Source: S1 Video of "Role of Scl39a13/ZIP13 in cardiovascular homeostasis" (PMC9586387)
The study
The authors ask what the zinc transporter ZIP13 does in the heart, using cultured primary neonatal cardiomyocytes and living mice, either wild-type or lacking the Zip13 gene.

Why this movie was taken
It is the wild-type control, to be compared with a matching movie of Zip13-knockout cells. Heart tissue from 3-day-old mice was minced, dissociated with enzymes and plated in 24-well plates at 500,000 cells per well; the paper says beating was observed after 3-4 days of culture. No drug or zinc treatment is mentioned for this movie. It is a single-panel, greyscale phase-contrast view through a 10x objective (Keyence BZX-810), with no fluorescent marker; bright and dark reflect the phase optics, not a reporter. The authors used such movies to measure brightness changes over time at the edges of cardiomyocytes. The file has 291 frames; the time between frames and the real duration are not stated, and the first and last frames show no clock or scale bar.

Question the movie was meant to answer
What do the cultured wild-type cells look like, and do they move, where in the field, and with what timing?

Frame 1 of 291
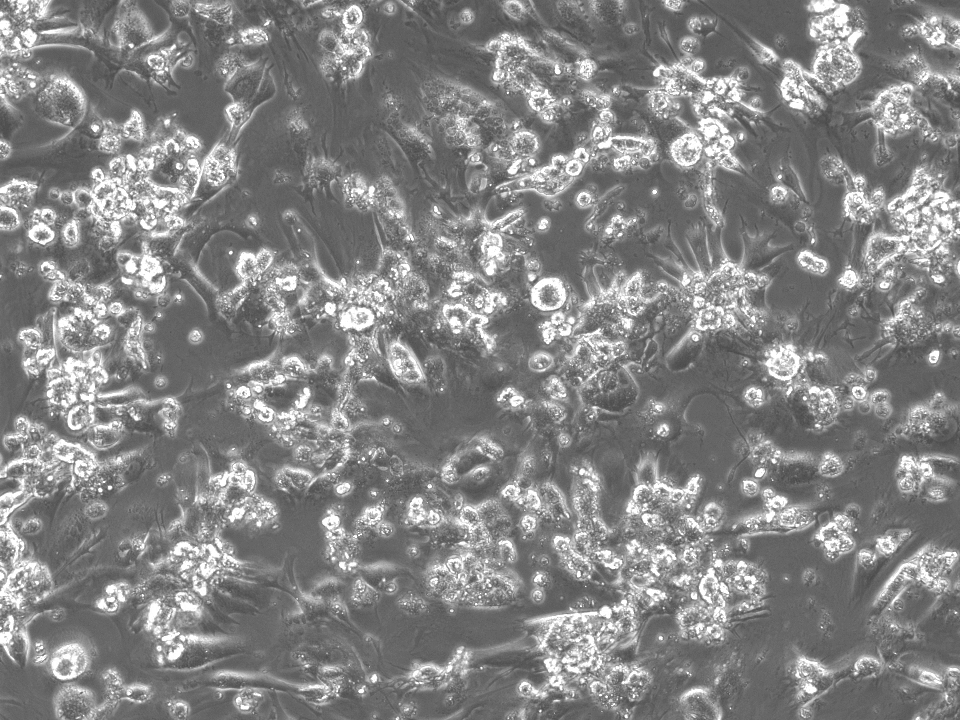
These are cells from 3-day-old mouse hearts, dissociated and left to rebuild tissue on plastic. Such preparations normally mix cardiomyocytes with fibroblasts and other non-muscle cells. Here, thick granular clusters, probably cardiomyocytes with attached rounded cells and debris, sit on or among thin, spread cells that are probably fibroblasts; without a marker, identity rests on shape alone. Many clusters have spread onto the dish, sending out tapered processes, and some fan out in radiating arms or reach toward neighbouring clusters. The small, very bright spheres are rounded cells, likely dead or never attached, as is common after enzymatic dissociation.

In cultured cardiomyocytes generally, spontaneous depolarisation opens L-type calcium channels, calcium released from the sarcoplasmic reticulum activates the sarcomeres, and gap junctions pass the excitation to coupled neighbours. Contraction pulls on cell edges, shifting the phase halo, which is why edge brightness can report beating. In connective-tissue cells ZIP13 sits mainly in the Golgi and probably moves zinc from there into the cytosol (PMC2575416); the study asks whether losing it disturbs heart cells, and these wild-type cells set the baseline.

One still frame cannot show contraction. It shows a patchy, adherent culture with physical contacts that could carry excitation between some clusters, while open gaps might leave others to beat independently.

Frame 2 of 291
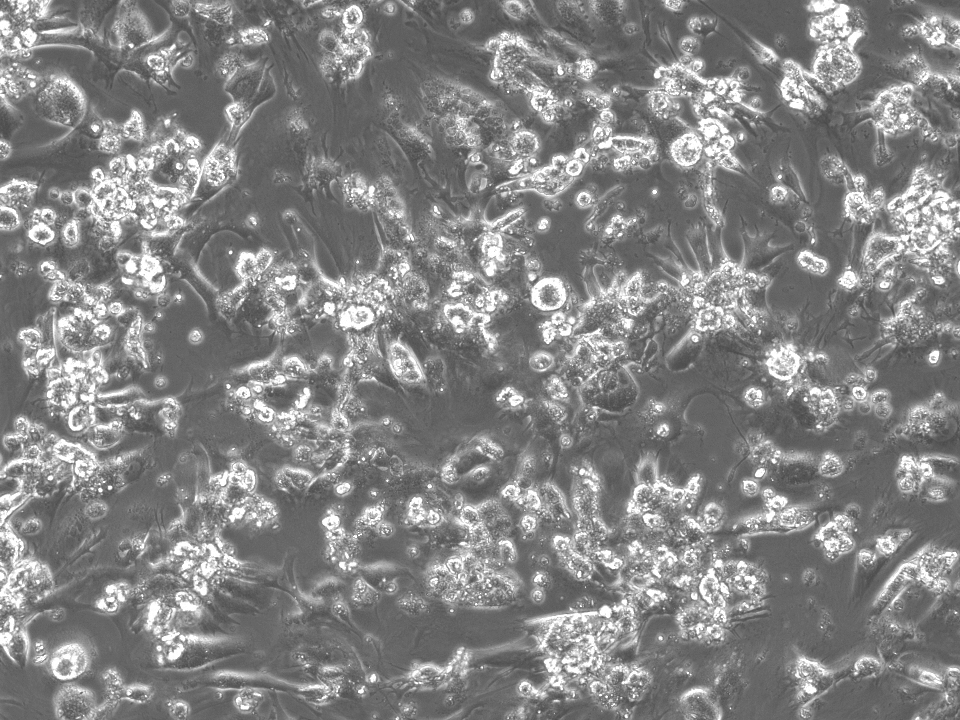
Most of the granular clusters change length together over this single frame step, most likely as a beat relaxes. The movement is largest in the central network, where the granular cells beside the large sphere shift by about a tenth of that sphere's diameter, but it is not confined there: clusters across the field and along its edges, and to a lesser extent the ring of cells and the fan of radiating arms, move in the same step. The granular material in them spreads back outward, as expected when sarcomeres let go and stretched attachments pull the cells to length.

The large sphere and the open dish between clusters hardly move, and the rounded cells of one outlying cluster not at all, so this is not stage drift. A whole-field change completed within one frame is far too abrupt for crawling. It fits cardiomyocytes, with non-muscle neighbours carried passively where they are attached. A beat requires the same cells to shorten and recover repeatedly, which one step cannot show, and without a frame interval no rate follows.

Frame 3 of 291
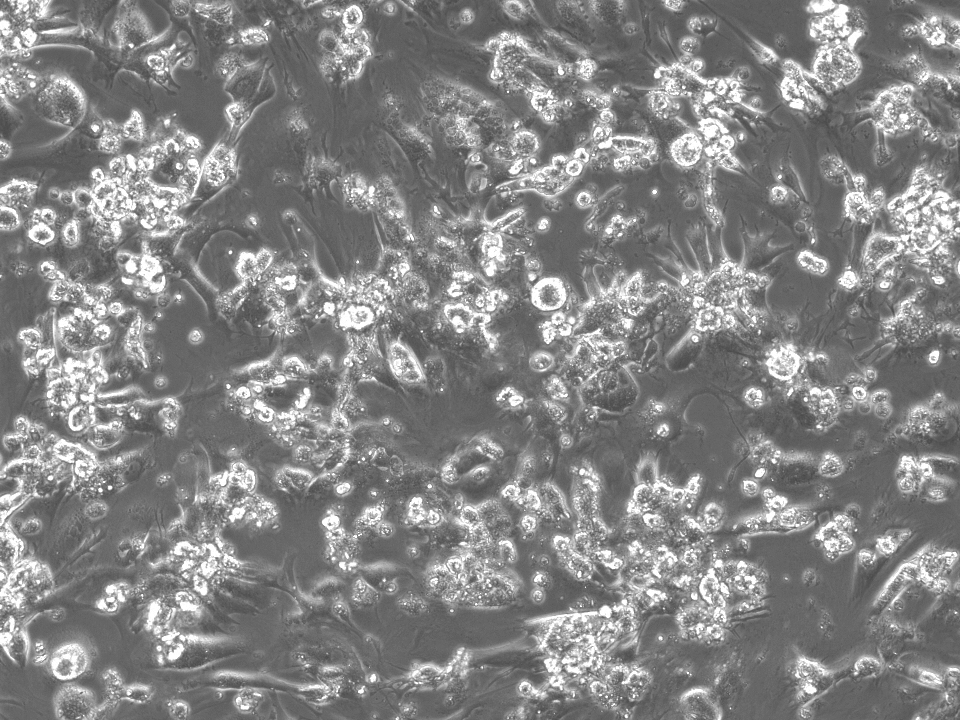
The culture is at rest over this step. The clusters that moved a frame earlier now hold still, and only the central granular cells creep slightly further in the direction of that movement, as if finishing their relaxation. The processes tethering cells to their neighbours neither tighten nor slacken.

This stillness makes the previous shift look like the end of a contraction, leaving the cells at a stable resting length. In cardiomyocytes generally, this is the interval when SERCA and the sodium-calcium exchanger have lowered cytosolic calcium, and the sarcomeres stay slack until the next action potential. The slower finish in the central network probably means that its cells relax more slowly, or pull against softer attachments, than those in the surrounding clusters. Whether the rest ends in another contraction cannot be read from this step alone.

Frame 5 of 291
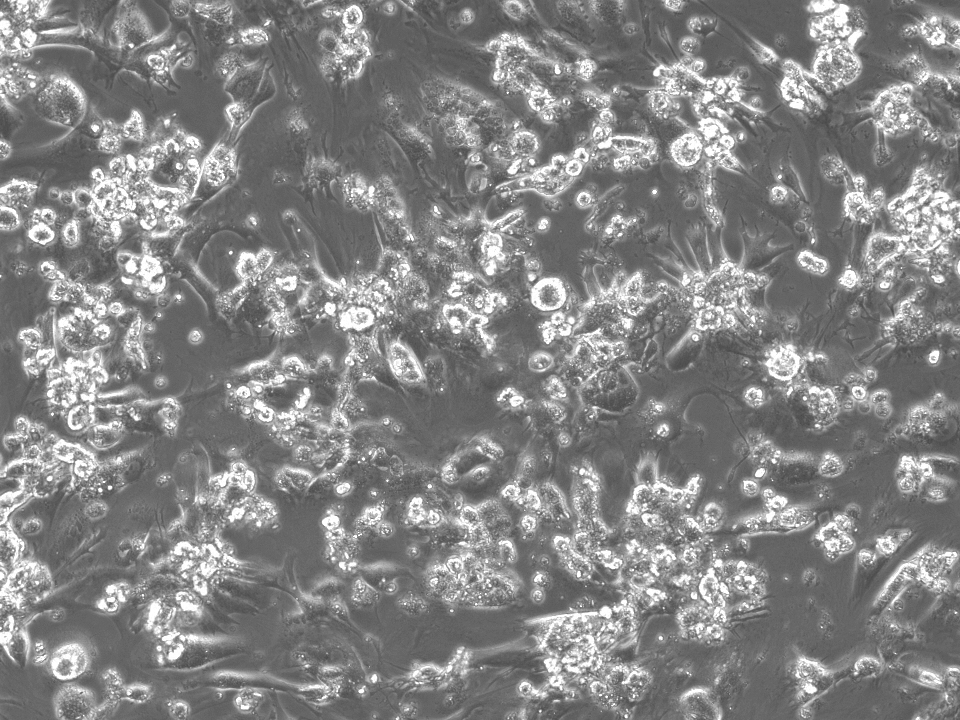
The clusters contract together here. After lying still through frames 2 and 3, the granular cells across much of the field are pulled inward, mostly toward the middle of their own clusters, as sarcomeres shorten. The strongest pull is in the central network, where cells beside the large sphere move by about a tenth of its diameter; large clusters at the field's edges and on either side of the centre move almost as far, and the ring of cells and the radiating arms less. About a sixth of the field moves visibly.

These cells take up the same displaced positions they held in frame 1, so the culture has now shown contraction, rest and contraction again. A cluster at one corner of the field contracts first, in frame 4, with the others following by frame 5. That order would fit excitation arriving from one side and spreading through coupled cells, although contraction only stands in for electrical activity here. The open dish stays in place and the large sphere is barely tugged, so the cells, not the stage, are moving.

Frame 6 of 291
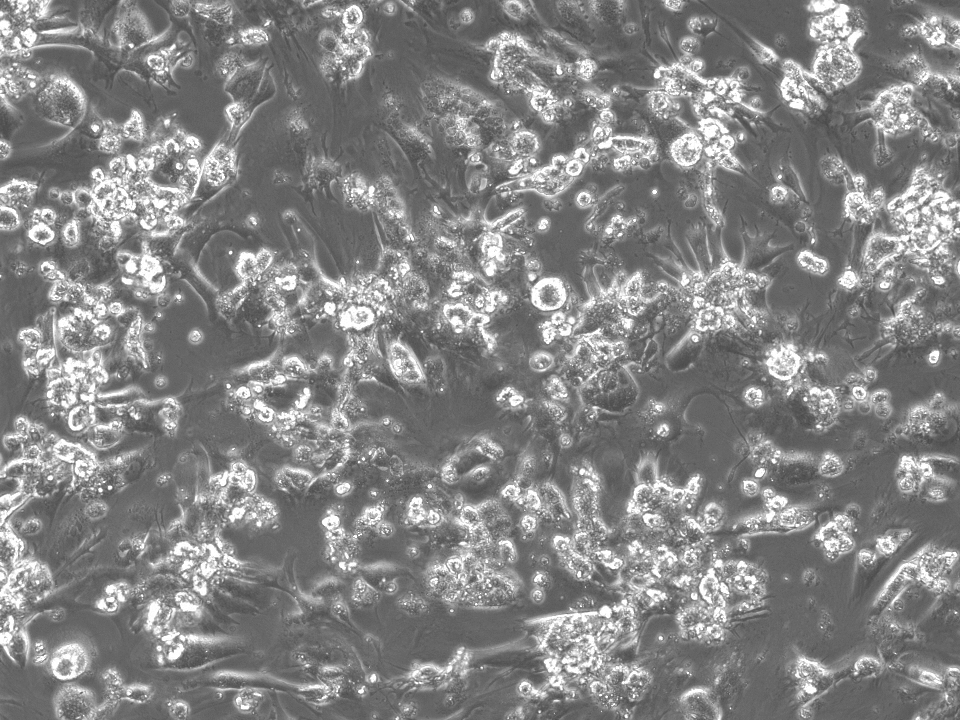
The clusters relax over this step, completing the beat seen at frame 5. Most surrounding clusters are already within about a tenth to a sixth of their resting position. The central network, including the bright flattened cell and its granular neighbours, lags and keeps about 40% of its shortening. In cardiomyocytes generally, relaxation follows calcium removal by SERCA and the sodium-calcium exchanger, while elastic proteins such as titin and stretched adhesions restore length.

The slower central recovery may reflect slower calcium removal or a different mechanical load; the movement alone cannot separate them. Because contraction took no more than a frame or so while central relaxation takes longer, the motion has the fast-rise, slower-fall form expected of a cardiac twitch. The clusters shorten and recover nearly together, which argues that they share one excitation rather than beating as isolated groups.

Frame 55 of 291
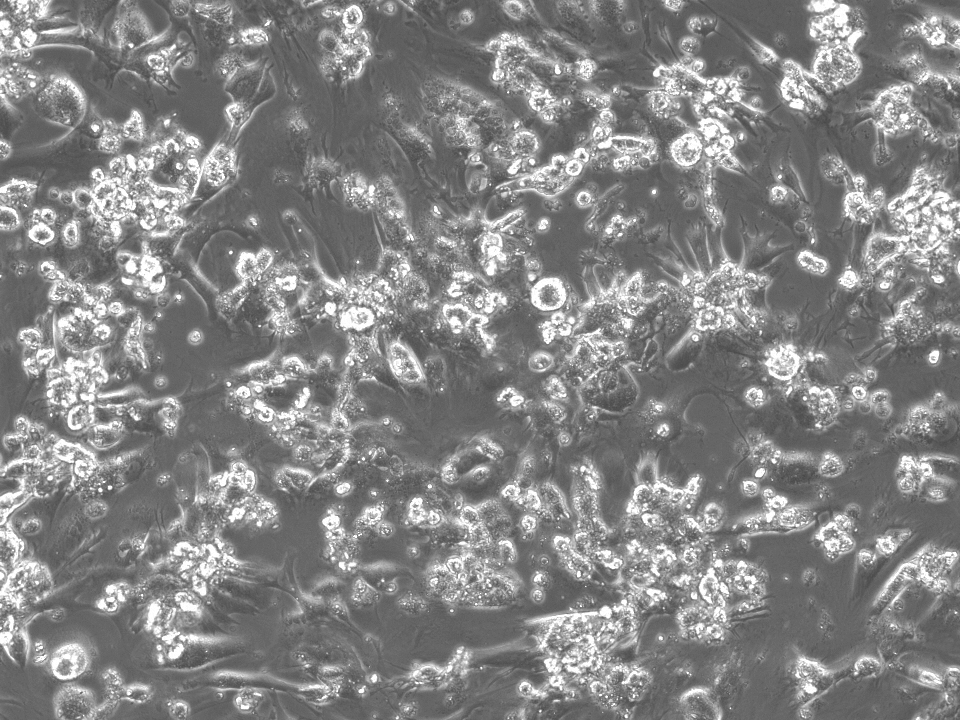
The culture beats steadily through these 49 frames. About eleven contractions run through nearly all the granular clusters, one every 4.6 frames on average, and frame 55 catches one of them: the central network and most clusters are shortened, while those along one side are already relaxing, having peaked a frame earlier. The clusters therefore share one rhythm with a small, repeated order, which fits excitation spreading from that side through coupled cells, as gap junctions generally allow. Cells across open gaps keep step too. Thin bridging cells might carry current, since in other cultures distant cardiomyocytes were synchronised through non-muscle cells (PMC10538996), but contacts beyond this view could also do so.

Between contractions the cells return to essentially the same resting position, so each twitch is fully reversed and adhesions hold; nothing suggests contracture. A slower process runs alongside: the bright granules near the tip of a granular process bordering an open gap begin to shift toward that gap without returning.

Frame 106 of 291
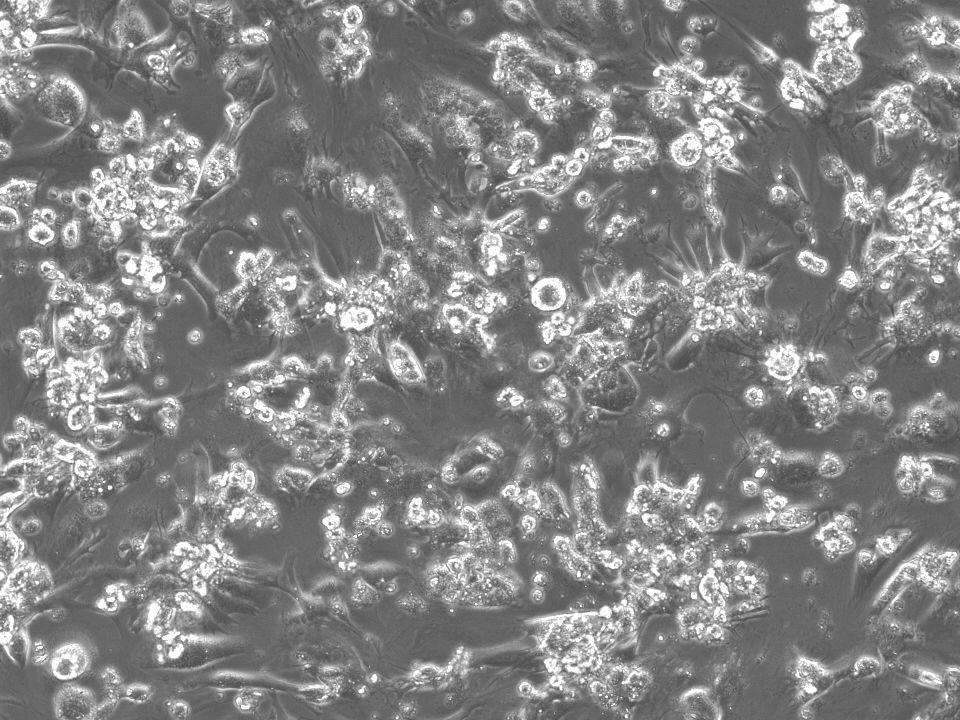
The rhythm continues unchanged, with about eleven more contractions at an average of 4.7 frames apart. Frame 106 again falls on a contraction: the central network is fully shortened while the clusters along one side are already letting go, just as at frame 55. The close resemblance between these two frames therefore comes from their matching place in the beat, and does not mean the cells are idle.

The earlier side clusters lead the centre by roughly half a frame or less, beat after beat, which supports a stable origin or entry point for excitation on that side. The central cells move furthest and stay short longest, so they may be more weakly anchored or slower to relax. Intervals vary only slightly, as expected when one dominant pacemaking site entrains coupled cells, although no electrical signal was recorded. The granules at the tip of the process beside the open gap keep edging into it; this one-way shift is far slower than the beat and independent of it in form.

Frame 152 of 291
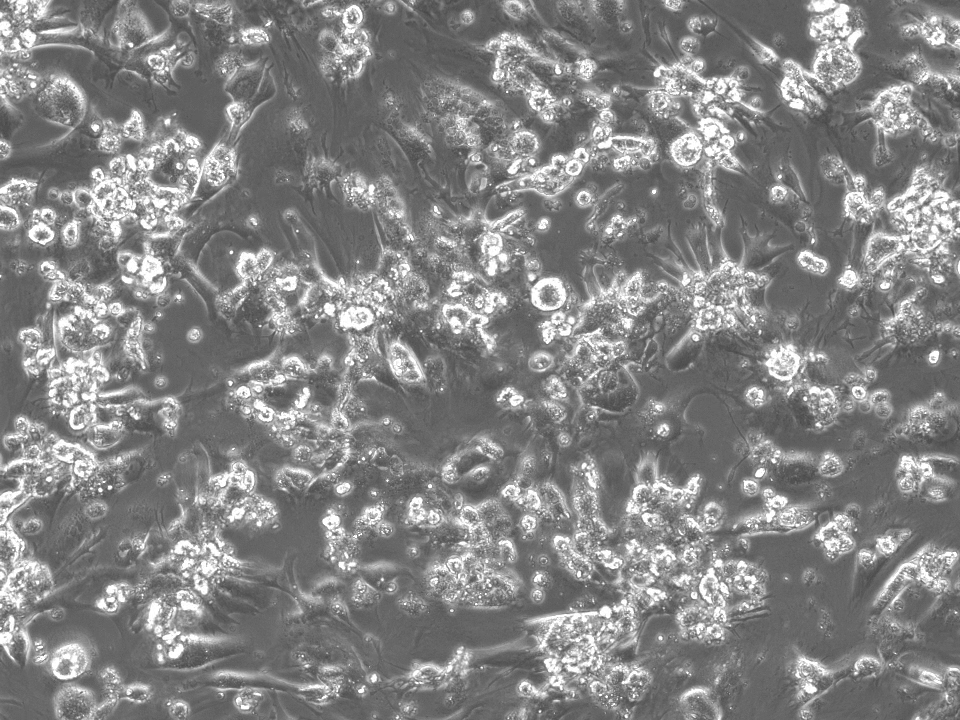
Ten further contractions pass through the culture, again about 4.6 frames apart, and frame 152 shows one at an early stage. The clusters along one side are still strongly shortened here, together with the centre, whereas at frame 106 they were already relaxing. The difference on that side therefore comes from timing within the beat: the frame falls slightly earlier, before the first-activated clusters have let go. One frame before, nearly every cluster was at rest, so shortening rises within about a frame.

That the same side leads again supports a repeatable path of activation. In heart cells generally, such regular, fully reversed twitches require calcium removal to match calcium entry and release; the clusters do recover between beats and show no lasting shortening, rounding or loss of contact. Peak displacement in the central network is about as large as in the earlier beats, so there is no sign of fatigue. The granular tip beside the open gap has crept slightly further.

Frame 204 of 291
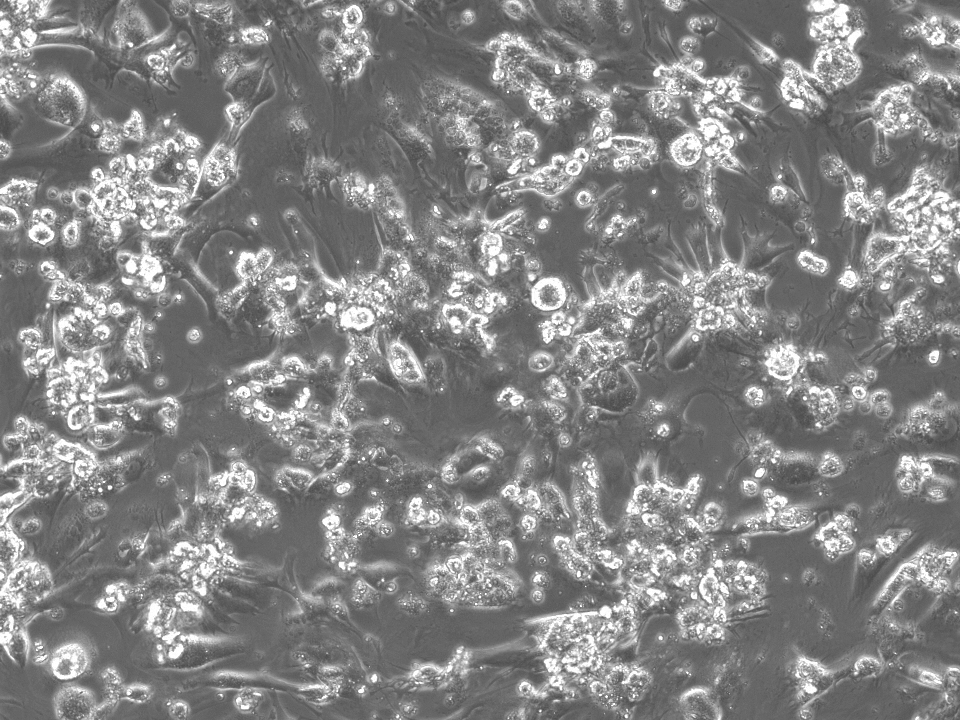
Eleven more contractions occur, about 4.7 frames apart, and frame 204 falls on the latest. The ring of cells shortens in step with the central network, moving about a quarter as far, and the granular stalk between them moves at nearly the same moment. The stalk thus passes at least tension, and possibly excitation. Clusters along one side have again led and are already relaxing, while the centre holds its shortening. Every main cluster follows the same rhythm, so the culture works as one loosely connected sheet despite its gaps, and each beat ends at nearly the same resting length.

The slow movement is now plain in the granular process beside the open gap: since the start its tip has advanced by a little more than a quarter of the large sphere's diameter, its bright granules have regrouped along it, and part of this happened in the last few dozen frames. Its own beat-linked movement is small. It may be protruding actively or being drawn by neighbours; the phase image does not separate these.

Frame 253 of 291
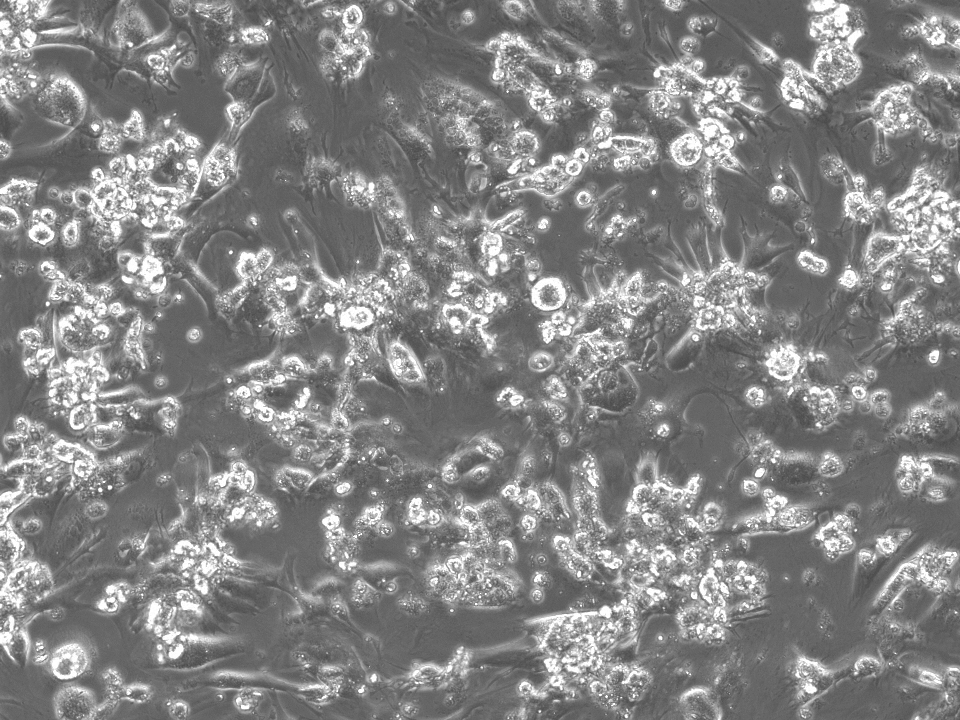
The culture beats about eleven more times, and the last contraction, caught at frame 253, comes early. It follows the one before by about 3.2 frames, where earlier intervals in the recording ran from 4.1 to 5.0. Every main cluster shares it, and the corner cluster that usually leads contracts first again, at frame 252, one frame ahead of the centre. The pacemaking site on that side therefore probably fired ahead of time and the rest followed. Frames missing from the recording could mimic this, because the frame interval is unknown.

The central network still pulls nearly as far as before, so calcium handling and force had largely recovered despite the shorter rest. The ring of cells, its stalk and the spindle-shaped cell beside it are tugged in step and keep their anchor points; the tug on the spindle-shaped cell is small and may be passive. The granular process beside the open gap has almost stopped advancing and stays where it reached.

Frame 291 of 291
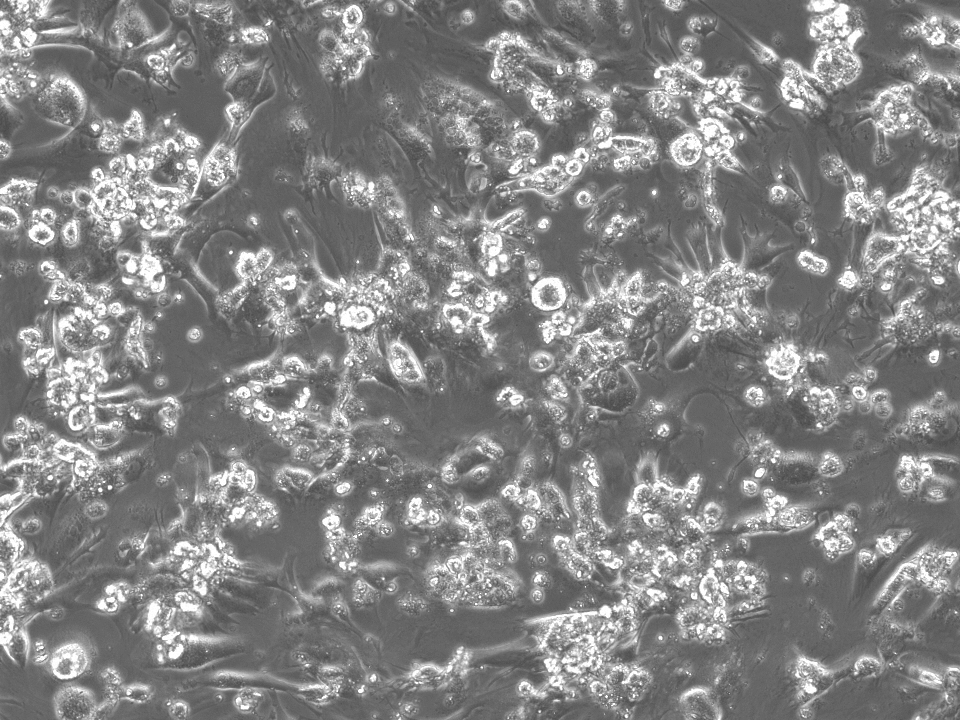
The rhythm recovers after the early beat. The next contraction is again somewhat early, about 3.6 frames on, and then intervals return to roughly 4.4 to 4.9 frames, giving eight contractions in these last 38 frames. The final one peaks at frame 290, and frame 291 shows it relaxing: most surrounding clusters have returned to rest, while the central network still holds about 40% of its shortening. The recording thus ends within a beat, with the same slower central recovery seen at its start.

The clusters' resting positions are nearly those of frame 3, so the beats in between left no lasting shortening and attachments held. The tip of the granular process beside the open gap has not returned, which marks its advance as a true one-way change.

For the wild-type baseline, these cells form a patchy, attached culture in which nearly all the granular clusters contract on one shared rhythm, entered from one side, while some rounded cells and thin spread cells stay still or are merely pulled. A beat rate per minute cannot be given without the frame interval.

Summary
Dissociated neonatal mouse heart cells formed a patchy, adherent culture of granular clusters, probably rich in cardiomyocytes, among thin spread cells that are probably fibroblasts. The clusters beat throughout. From frame 1 to 291 they contracted 64 times, about every 4.65 frames, each time pulling inward within about a frame and recovering over one to two. In cardiomyocytes generally, calcium release drives the shortening, calcium removal relaxes it, and gap junctions pass excitation.

Nearly all the clusters shared this rhythm, even across open gaps. The central network moved furthest, by about a tenth of the large sphere's diameter, and relaxed most slowly; the ring of cells and the radiating arms moved less. Clusters along one side, with one at its corner first, led the centre by about a third to three quarters of a frame, beat after beat. Around frames 250 to 257 two beats came early, after intervals of about 3.2 and 3.6 frames, and the usual rhythm then resumed. Resting positions were nearly unchanged at the end, so there was no contracture or loss of attachment.

A separate, slow movement was one-way. The tip of a granular process bordering an open gap advanced by a little over a quarter of the sphere's diameter, mostly before frame 204, and did not return.

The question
Largely answered. The wild-type cells are attached granular clusters with processes, spread thin cells and many rounded cells. They do move: about a sixth of the field shifts visibly at each contraction, in clusters across the whole field, while open dish and some rounded cells stay still. Compare frames 3 (rest), 5 (contracted) and 6 (relaxing), or 289 to 291. Most of the later frames described (55, 106, 152, 204, 253) fall on contractions, so they look alike without the cells being idle. Timing is regular in frames, but beats per minute need the frame interval, which is not stated. Very sparse sampling could in principle hide extra beats; the fast shortening and slower recovery look like a normally sampled twitch. Coupling is supported by shared timing and a constant order, but no electrical signal was recorded.

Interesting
1. One side always led. It may hold the pacemaking cells, or excitation may enter from beyond the view. The lead is well supported, its cause is not. Voltage or calcium imaging over a wider field, and silencing that side locally, would test it.

2. Clusters kept step across gaps. Cardiomyocytes in other cultures have been synchronised through non-muscle cells (PMC10538996), so thin bridging cells or the granular stalk might carry current, but contacts outside the view would also do. Connexin-43 and troponin staining, and cutting a bridge with a laser, would separate these.

3. The early beats around frame 253 may be premature firing, since the usual leading cluster led them too. Missing frames could look the same. The original file with its time stamps would settle it.

4. The advancing process may be active protrusion, or a cell drawn by its neighbours. The movement is fairly certain, the cell type is not. Live actin imaging with vimentin and troponin staining would help.

